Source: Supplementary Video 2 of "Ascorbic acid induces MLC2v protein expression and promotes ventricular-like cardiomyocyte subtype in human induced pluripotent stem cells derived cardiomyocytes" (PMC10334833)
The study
The authors differentiate human induced pluripotent stem cells (hiPSCs) into cardiomyocytes in culture, and test what ascorbic acid does to their sarcomeric proteins, mitochondria, metabolism and electrical properties.

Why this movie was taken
It belongs to the part using a reporter line, MLC2v-mEGFP hiPSC, in which the ventricular myosin light chain 2 (MLC2v) gene is tagged with GFP. Cardiomyocytes made from this line were kept in long-term culture, to the stage the paper calls D60C; the text places this movie before the comparison of maturation media with and without ascorbic acid. This is a single bright-field view of the same area shown in Supplementary Video 1. No fluorescence is shown here, so the yellow-green tint is not the GFP signal. Whether the cells had been purified is not stated for this movie. The file has 47 frames; frame interval and scale are not given, and there is no printed clock or scale bar.

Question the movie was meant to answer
What, if any, movement is visible in this area of the culture, where is it, and does it change over time?

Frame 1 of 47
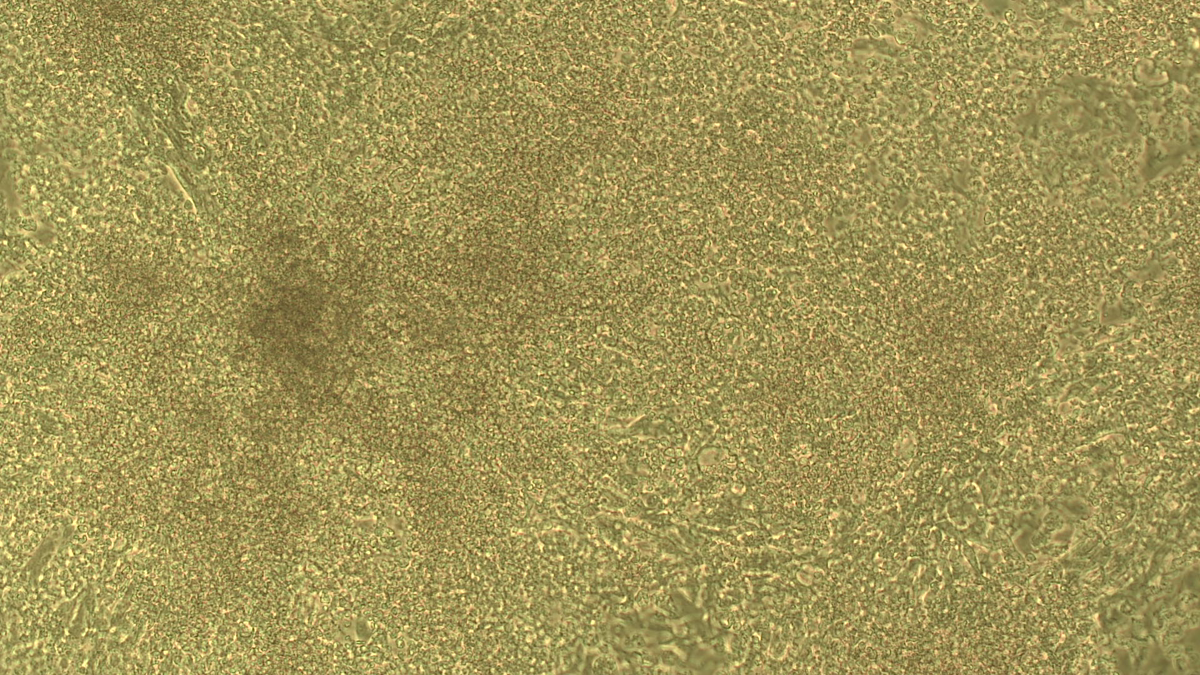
The culture is a dense, nearly continuous sheet of hiPSC-derived cells in long-term culture, made from the MLC2v-mEGFP line. MLC2v is the regulatory light chain of ventricular myosin, so its tag marks ventricular-type cells, but this bright-field view cannot say which cells express it. In such cultures generally, cardiomyocytes depolarise spontaneously; calcium enters through L-type channels, triggers further release from the sarcoplasmic reticulum and frees actin for myosin, and the sarcomeres shorten until calcium is pumped away. Gap junctions can pass the impulse between neighbours, so a well-coupled sheet beats as one, while gaps or non-muscle cells can break it into separate regions. The movie asks whether this tissue moves, where, and whether the motion is steady.

Most of the sheet is tightly packed and finely granular, with individual cell borders hard to follow. It darkens into a compact mound with broader dark patches around it, where cells have probably piled up or contracted into thicker tissue. Toward the margins the sheet gives way to smoother, flatter islands and elongated cells, possibly thin cardiomyocytes or fibroblast-like stromal cells; shape alone cannot decide. One still frame cannot show whether the tissue is relaxed or shortened, so beating remains to be tested.

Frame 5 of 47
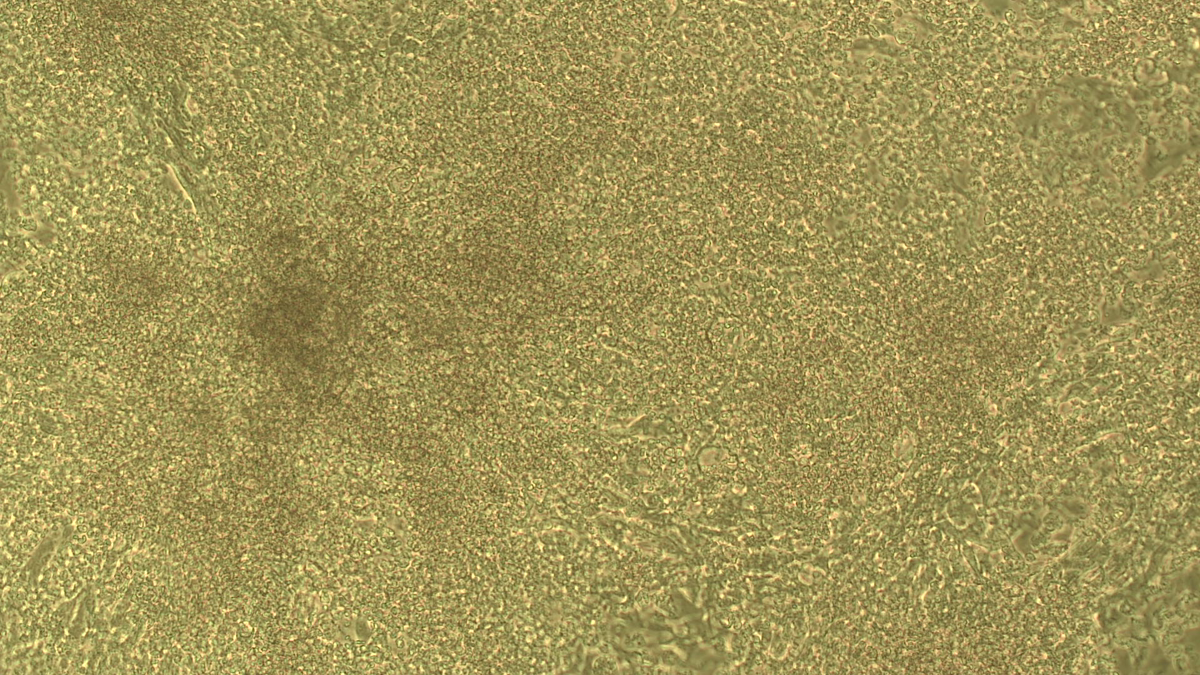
The tissue begins a contraction before this interval ends. It is at rest through frame 3. In frame 4 the cardiomyocytes in the sheet beside and below the dark mound move first, their grain smearing into short parallel streaks. By frame 5 about two thirds of the field has shifted, including the flatter far margin, where the pale rounded cell, the thin curved process and the smooth flat islands are drawn toward a common centre between them. Each moves by less than the width of one bright grain, so spacing judged by eye looks fixed.

Such a start after rest fits an action potential that releases calcium in many coupled cells within about one frame of each other. The leading sheet slides away from the mound and the strip between them stretches, so part of what moves is passive tissue being pulled. The sheet beside the mound may be excited earliest, or may simply be the least restrained; motion cannot separate these, because in other hiPSC-cardiomyocyte sheets contraction began at several sites although the electrical wave had one origin (PMC7511828).

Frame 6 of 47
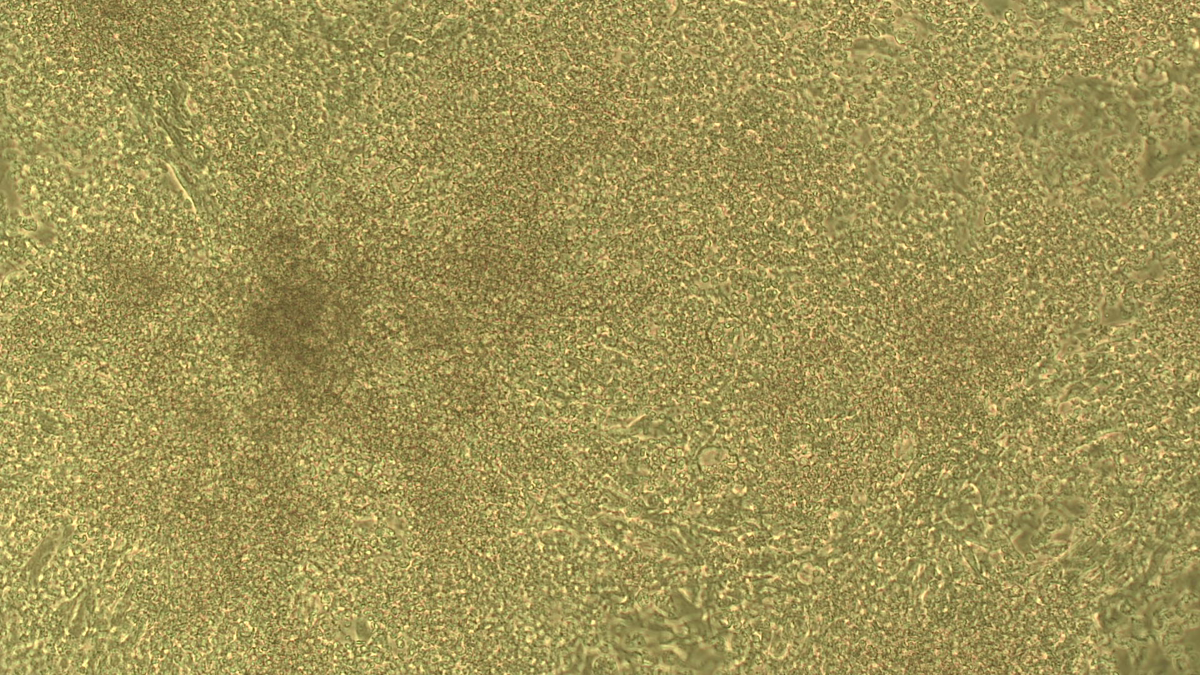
The contraction reaches its greatest extent in frame 6 and spans most of the culture. Tissue converges on several centres at once: the mound, the cells beyond the outer end of the slim elongated cell, and a patch in the far margin toward which the pale rounded cell, the thin curved process and the flat islands are all pulled. At the strongest centres the tissue shrinks by roughly 3% in area, and the mound's core darkens slightly as it is drawn together, as expected when shortening cells thicken.

The sheet beside the mound, which moved first, has already swung back past its resting position toward the mound. Its own shortening may have faded while neighbours still pull, or stronger neighbours may now be overpowering it. In other hiPSC-cardiomyocyte monolayers on rigid plastic or glass, such multiphasic motion occurs although action potentials across the area are alike, and is attributed to cells of unequal strength tugging on one another against firm adhesion (PMC9299844). The plain stretch of sheet between the mound's dark patches and the far flat island hardly moves, so the culture beats in patches.

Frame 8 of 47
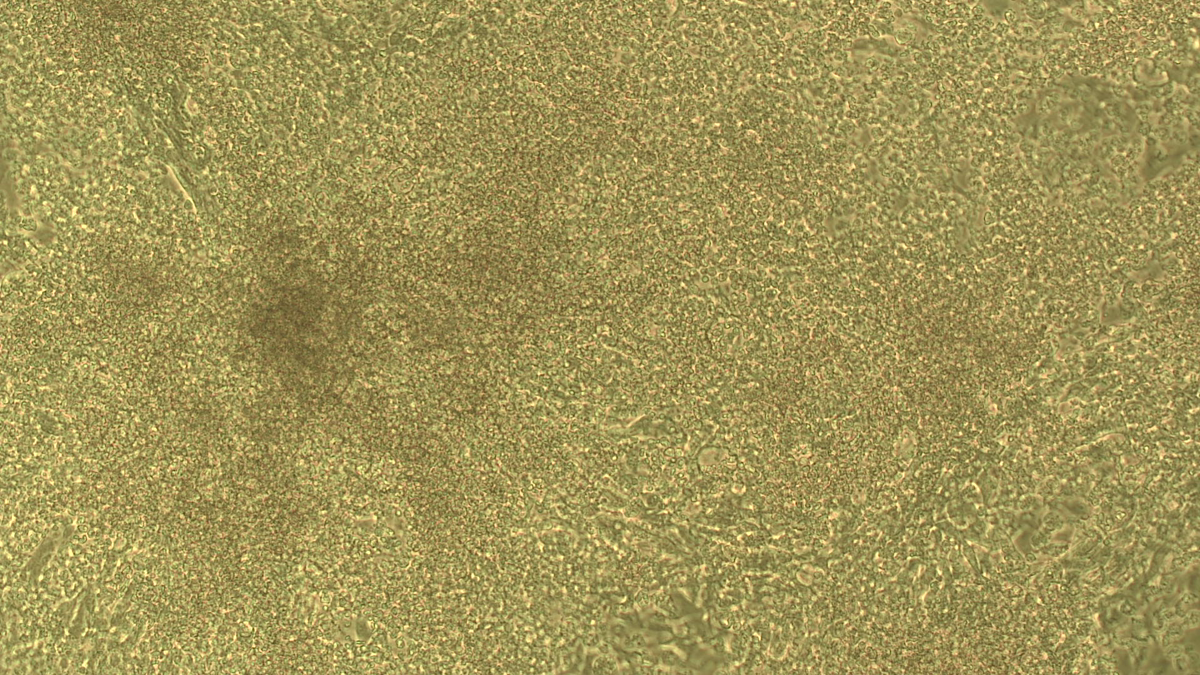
The tissue relaxes over these two frames. In frame 7 the average displacement is about half of what it was in frame 6, and in frame 8 nearly all of it is gone. The pale rounded cell, the thin curved process and the flat islands move back outward to where they started, and the mound's core pales again, so the inward pull and recoil expected of a beat are both present.

Release is not quite simultaneous. The cells beyond the outer end of the slim elongated cell keep a clear displacement in frame 7 and a trace in frame 8, when the sheet near the mound is already at rest. Presumably calcium is being pumped back into the sarcoplasmic reticulum and out of the cells, cross-bridges detach, and elastic neighbours and the substrate restore the resting shape; different rates of calcium removal or different loads could explain the late patch. The return to the same positions shows that the shortening left no lasting rearrangement.

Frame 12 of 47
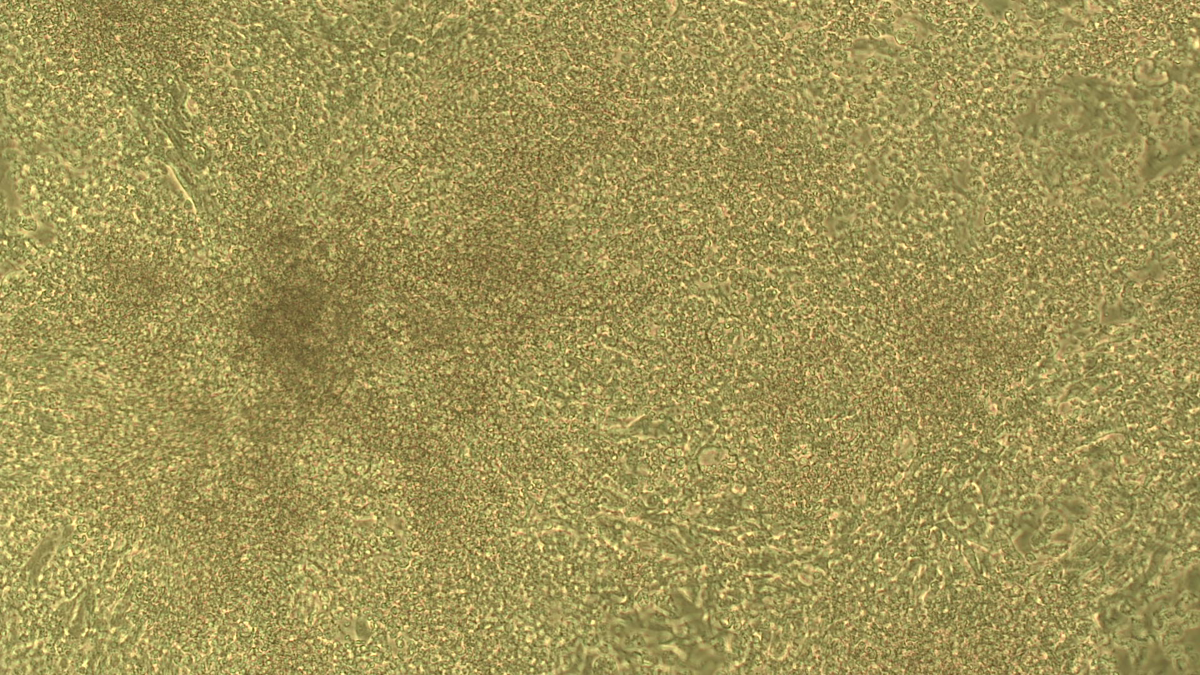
The cardiomyocytes rest from frame 9 through frame 11 and then start a second contraction in frame 12. As in the first beat, the sheet beside and below the mound leads: its grain smears into short, nearly parallel streaks, meaning the cells moved appreciably during a single exposure. That sheet again slides away from the mound and stretches the strip beside it. The far margin has only begun to shift, by about a quarter of the distance it moved at the first peak, and the mound itself has barely moved.

The repeated order suggests a fixed pattern in this tissue, either an excitation that reaches the leading sheet first or a sheet that is easier to shorten than its neighbours. Sarcomeres shorten fastest early in a beat, before the load has built up, which fits streaking at onset. This onset comes eight frames after the first, so the tissue is beating repeatedly on its own, presumably because some cells depolarise spontaneously to threshold between beats.

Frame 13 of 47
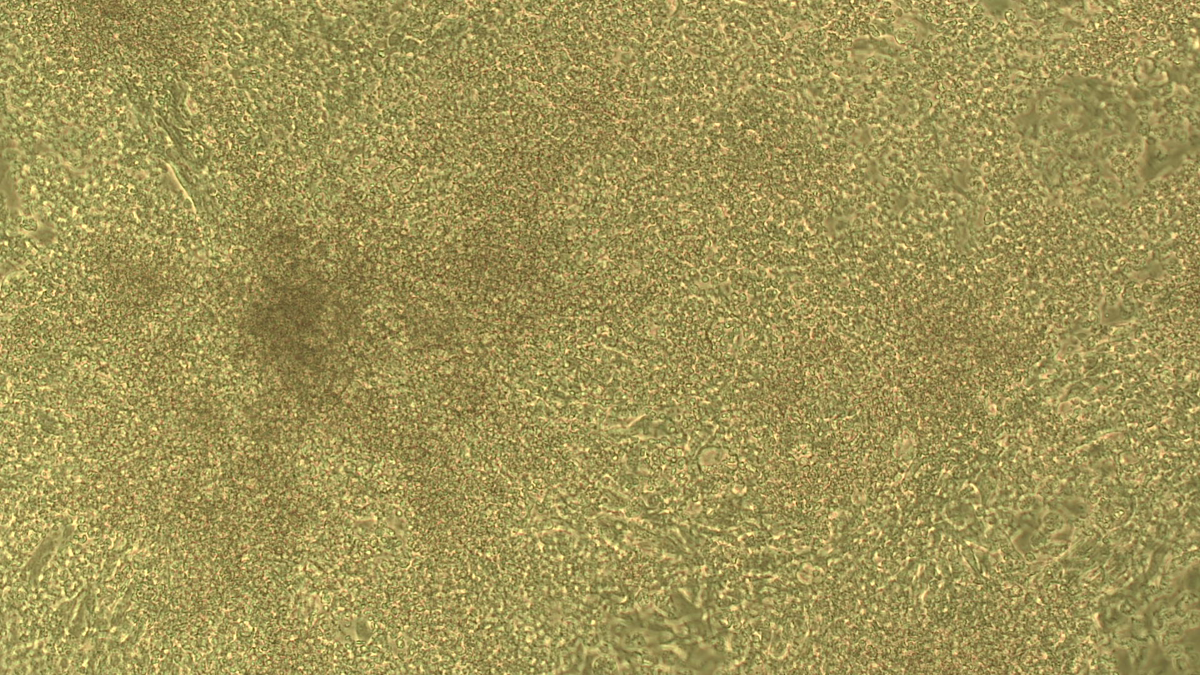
The second contraction reaches its greatest extent in frame 13. Nearly three quarters of the field is displaced, in almost exactly the pattern of frame 6: tissue converges on the mound, on the cells beyond the slim elongated cell, and on the far-margin patch, where the pale rounded cell, the thin curved process and the flat islands are again drawn together. The slim cell itself is tugged slightly away from the mound. The mound's core is darker and more compact, as piled-up cells are pulled inward and thicken.

The grain is crisp again although the tissue is displaced, so cells are moving slowly here: cross-bridge force is roughly balanced by the stretched surroundings and the substrate. The leading sheet has reversed and is now pulled back toward the mound. Because the same centres gather tissue in both beats, the map of shortening and stretched regions is probably set by lasting differences in cell strength, coupling or adhesion, and not by chance from beat to beat.

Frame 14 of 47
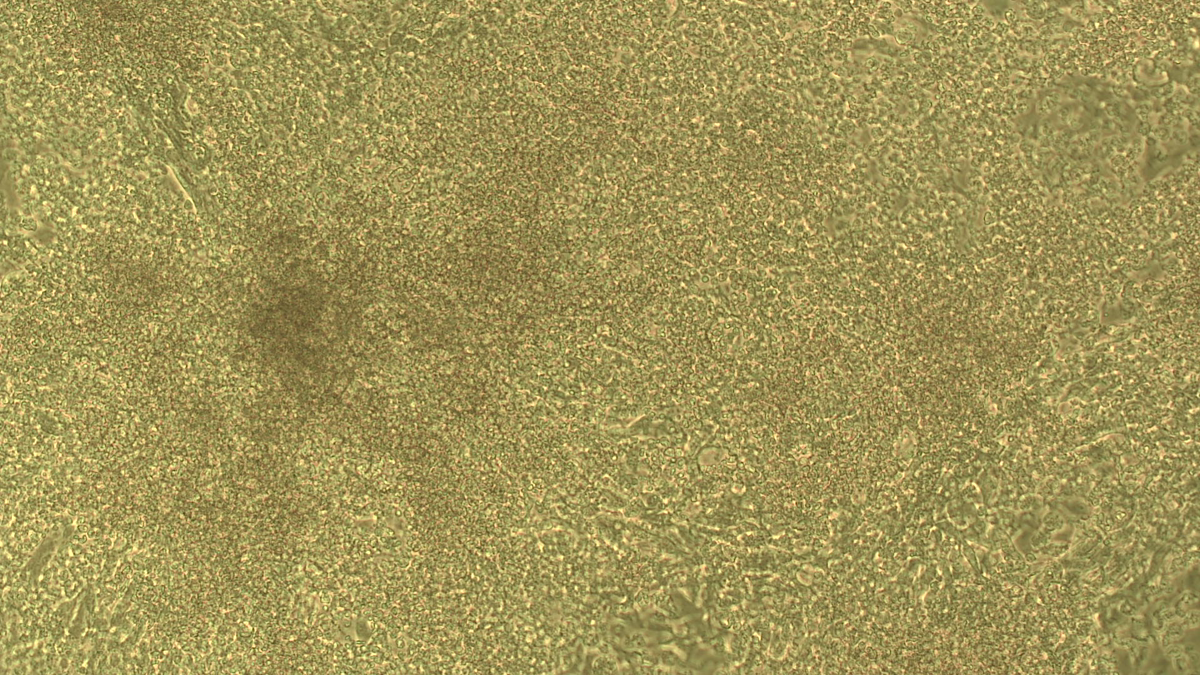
The tissue has relaxed by frame 14. All centres have released, the far-margin landmarks and the cells beyond the slim elongated cell are back at their resting places, and the mound's core has paled to its earlier shade. Calcium has therefore presumably fallen far enough in all of these cells for cross-bridges to let go, and the stretched surroundings have pulled the tissue back to its resting shape.

The second beat was shorter than the first in frames: displacement occupied frames 12 and 13 only, against frames 4 to 7 before. A beat that follows a shorter rest can be briefer because calcium handling and repolarisation have had less time to recover, but uneven recording of frames would look the same, and the frame interval is unknown. The complete recoil on both sides of the culture shows that the far margin took part in the beat, whether by its own shortening or partly by being pulled.

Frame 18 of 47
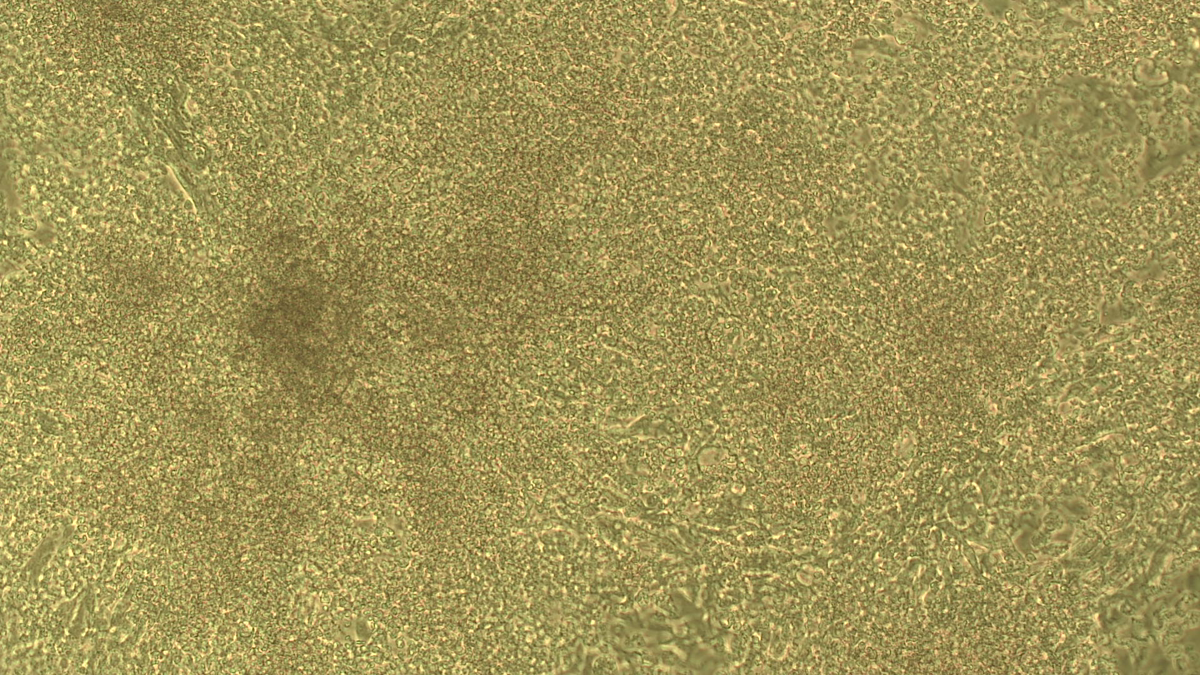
The cardiomyocytes stay at rest from frame 14 through frame 18. Nothing in the sheet, the mound or the far margin moves beyond the small residual flicker of the recording, and the landmarks that were drawn together at frames 6 and 13 keep their resting spacing. Cytosolic calcium is presumably low and few cross-bridges are pulling.

The rest shows that the tissue is not held in contracture: it empties its tension fully between beats. Somewhere in the sheet, spontaneously active cells are probably drifting toward threshold, through inward currents such as the HCN current or through calcium leaving by sodium-calcium exchange, which bright-field cannot show. The first two beats began eight frames apart, at frames 4 and 12, so if that spacing held another would be due near frame 20.

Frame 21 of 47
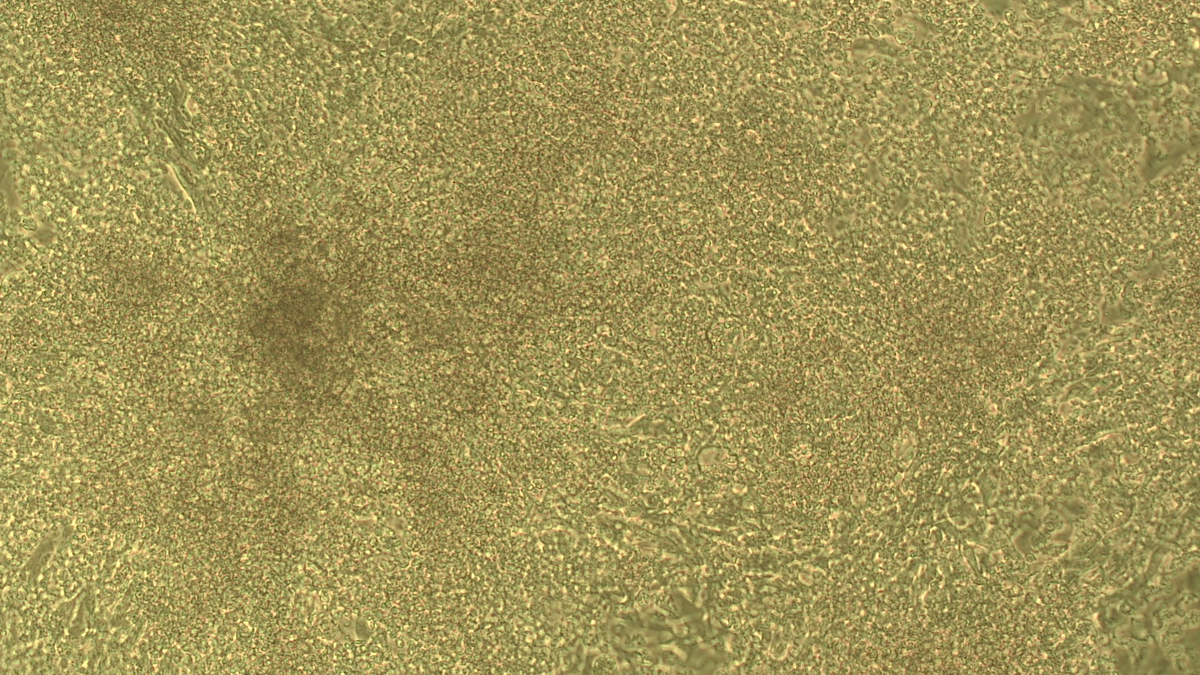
The third contraction starts in frame 21, after rest through frame 20. The sheet beside and below the mound again leads and again slides away from the mound, this time with the largest average shift it has shown. Rather more than half of the field has now moved. The far-margin landmarks have covered about half of the distance they reached at the earlier peaks, and the mound has hardly begun to draw in.

The order is therefore the same for a third time, with the leading sheet ahead of the mound and the far margin by a fraction of a frame to one frame. Excitation passing through gap junctions could produce this, but so could simultaneous excitation of cells that carry different loads. The onset comes nine frames after the one at frame 12, close to the earlier eight, so a spontaneous rhythm is a better description than isolated twitches.

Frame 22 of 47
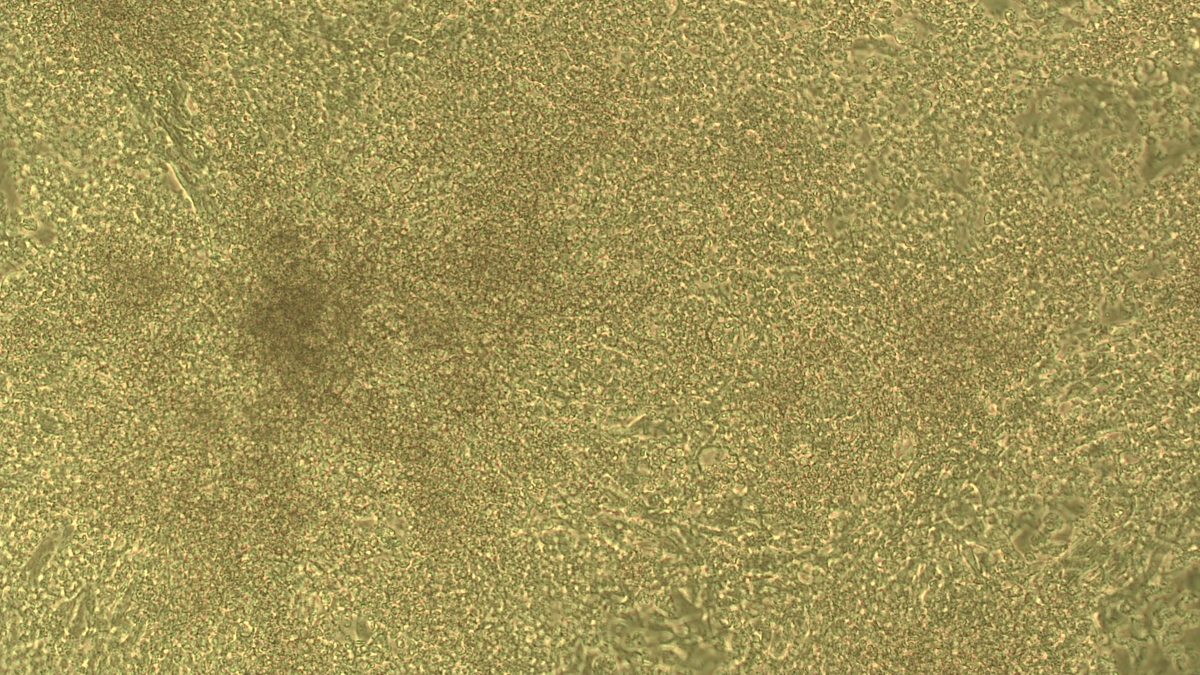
The third contraction is at or near its peak in frame 22. Almost four fifths of the field is displaced, and tissue converges on the mound, on the cells beyond the slim elongated cell and on the far-margin patch, matching frames 6 and 13 closely. The mound's core darkens as it is drawn in. In the far margin, the pale rounded cell, the thin curved process and the flat islands are pulled toward one another. The leading sheet has mostly swung back.

Active shortening at the centres must be balanced by stretch elsewhere, and it is: the strip beside the mound is lengthened while the mound itself shrinks. Stretched cells may be weaker cardiomyocytes, cells that have already relaxed, or non-muscle cells. The repeated centres mean the far margin contains, or lies next to, contractile tissue; it is not simply an inert edge. Without a label in this view, the cells responsible cannot be named.

